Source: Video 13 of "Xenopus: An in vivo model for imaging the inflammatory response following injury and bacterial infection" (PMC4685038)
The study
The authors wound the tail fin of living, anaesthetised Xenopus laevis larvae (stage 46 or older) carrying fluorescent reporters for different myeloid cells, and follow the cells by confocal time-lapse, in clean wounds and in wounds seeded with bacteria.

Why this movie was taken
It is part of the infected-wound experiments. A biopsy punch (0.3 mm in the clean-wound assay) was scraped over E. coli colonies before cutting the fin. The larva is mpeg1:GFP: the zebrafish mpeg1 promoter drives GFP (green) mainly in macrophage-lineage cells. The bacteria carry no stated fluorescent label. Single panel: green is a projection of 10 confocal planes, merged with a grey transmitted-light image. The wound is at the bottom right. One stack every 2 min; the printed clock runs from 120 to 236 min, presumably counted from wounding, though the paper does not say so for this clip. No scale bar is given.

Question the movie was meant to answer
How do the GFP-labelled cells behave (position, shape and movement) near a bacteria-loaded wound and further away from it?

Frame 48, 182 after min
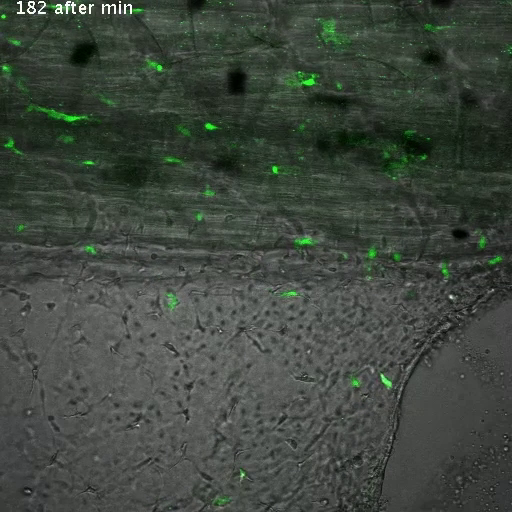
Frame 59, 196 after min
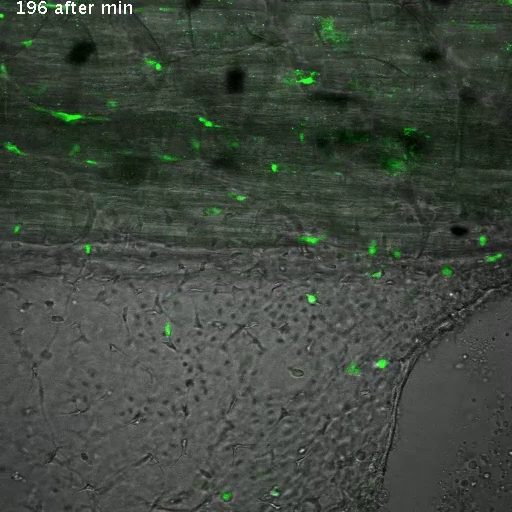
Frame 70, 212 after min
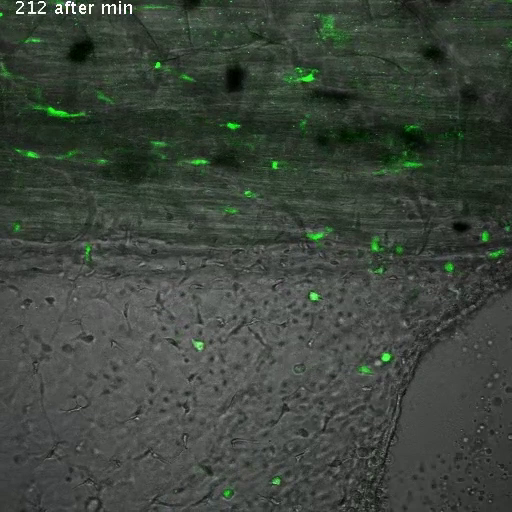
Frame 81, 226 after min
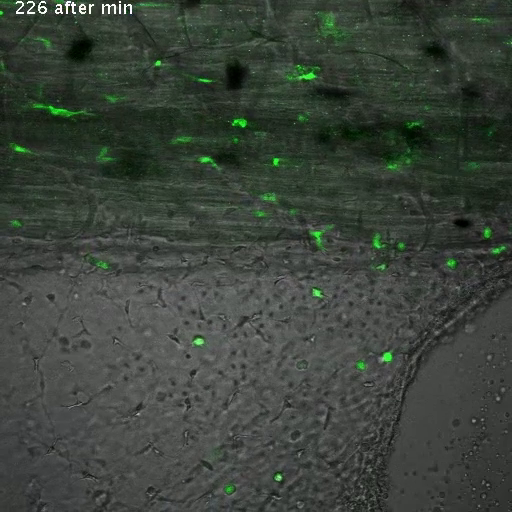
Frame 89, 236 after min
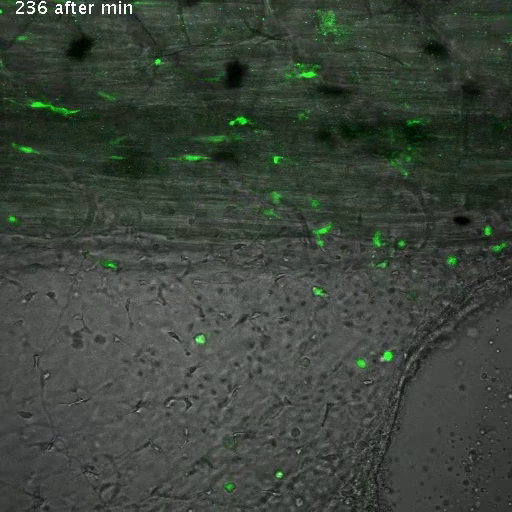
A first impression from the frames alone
Labelled cells round up and stop in the fin while flank cells keep crawling. Seen: from about 188 min the margin pair, the cell below the muscle border, the two deep-fin cells and the last travelling fin cell become compact and nearly still. Flank cells remain elongated and keep gliding along the fibres to 236 min. Established: macrophage-lineage cells round when they lose front protrusion or adhesion, take up large loads, or die. Inference: a stop or detachment cue, bacterial product, loss of matrix support or death acts in the fin compartment. Continued flank motility makes whole-animal failure less likely. The background does not predict a compartment-wide arrest.

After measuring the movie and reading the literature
Fin macrophages round up and stop, as published
In one tadpole with an E. coli-loaded wound, seven of seven brightly labelled macrophage-type cells followed in or at the edge of the open fin came nearly to a stop by 220 minutes, most of them as round balls, while more than half of the cells over the muscle kept moving; the source paper already reports and plots this for this movie.

What is missing comes first. The cause cannot be tested from these movies: there is no time-matched clean mpeg1 wound, no visible bacteria and no death dye. The movie is one larva.

The observation itself holds. Seven bright macrophage-type cells, six in the open fin and one where the fin meets the muscle by the wound, had crawled at about 1.3-3 um/min (six measurable before 182 min). By 212-236 min all seven were at 0.16-0.45 um/min, six of them clearly round. I removed 30 duplicate frames and corrected for local drift, since the fin rotates. Blind retracking went from no slow, round fin cell before 180 min to six of six at the end.

Several measurements narrow the first reader's wording. The stop is staggered from 186 to 220 min. A dim object in the fin still registers movement at the lowest threshold. In the flank, 7-11 of 19-23 cells are slow too, so the sharper contrast is rounding with arrest: six of six in the fin against one to three of 19-23 in the flank at the two higher thresholds. At the border, six to seven of ten are slow.

This is published. The paper says a subset of mpeg+ cells at the infected site slowed and rounded, cites this movie, marks the cells in Fig. 8B and plots their speeds in Fig. 8D. It likens them to feeding macrophages; Fig. 2 shows one that paused for 92 min after engulfing a dying cell, then moved on.

I therefore favour bacterial uptake or a bacterial product, at about even odds. Decline of the fin tissue is a serious rival: fin texture changes more than flank texture, although rotation and focus contribute. An imaging step lies between 178 and 180 min, but fin speed was the same just before and after it and fell only later. Infected lurp:GFP cells stayed fast and clean-wound cells rarely rounded, but slow cells in the clean movie rose from 2 of 19 to 6 of 26, and neither movie is a matched control.

Two small points remain. Stopping time does not follow distance from the wound, though seven cells exclude only a strong gradient. And three of five cells the authors mark as non-stalling are nearly still late on. These hint at a fin-wide effect, but slow border and flank cells weaken it. LPS is known to slow macrophages. I score the finding low: real, but already seen, drawn and plotted.

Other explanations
1. Local decline of the wounded fin (swelling, mounting, low oxygen, early death): about 0.25.
For: transmitted-light change in the fin rises from about 0.05 to 0.11-0.18, flank about 0.03; fin sharpness falls 5.35 to 4.2; weakly labelled fin cells round too.
Against: bright cells keep outline and GFP for more than 30 min, with one partial fall (track 33). Rotation and focus also raise the change measure. Not excluded; no death dye.

2. Imaging change or light dose: about 0.1.
For: a one-interval step between 178 and 180 min (fin green-minus-red 4.02 to 2.73, flank 14.41 to 13.60), just before the first stops.
Against: fin speed did not change at the step (2.09 before, 2.01 um/min at 180-188); it fell later, to 1.11 and 0.27, while the flank kept 0.85-1.28. The paper says light activates undirected migration.

3. Ordinary settling without bacteria: about 0.13.
Against: in clean mmc6 only 1-2 of 17-26 red-channel cells per window are slow and round. But slow cells there rise from 2 of 19 to 6 of 26, it ends about 3 h after wounding, and the reporter differs, so it is not time-matched.

4. False stopping from drift, defocus, bleaching or duplicates: about 0.02. Drift corrected, duplicates removed, moving flank cells found by the same measure.

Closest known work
PMC4685038 (opened): nearest by far; same movie, same cells, same rounding and arrest, plotted. Left as new: only that stops are not ordered by distance in 7 cells, and that 3 of 5 cells marked as non-stalling are nearly still late on.

PMC10250321 (opened by passages): LPS lowers macrophage directionality and velocity toward CCL2 in vitro and exit from the mouse peritoneum. Same: a bacterial product slows macrophages. Differs: mouse, 24 h exposure, no live infected wound.

Not opened, abstract openings only: PMC7917198 and PMC11705633 (TLR2/MyD88 and TIRAP in leukocyte migration at zebrafish tail wounds), PMC4342038 (aquaporin-1 and macrophage motility in vitro), PMC9002135 (rounder macrophages on RhoGEF overexpression). These are leads, not tests.

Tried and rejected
Drift or duplicates as the cause: rejected.
A simultaneous stop at 188 min: rejected, 186-220 min.
A stop triggered at the 178-180 min imaging step: not supported, speed unchanged at the step.
A wave spreading from the wound: no order by distance, but only 7 cells.
Every labelled fin cell stops: rejected, one dim object still registers movement.
Every flank cell moves: rejected.
Every leukocyte in an infected fin stops: not seen in mmc14.
Fin transmitted-light change as a death test: set aside, confounded by rotation and focus.
mmc10: opened, not analysed; clean lurp:GFP could not settle an mpeg1 question.

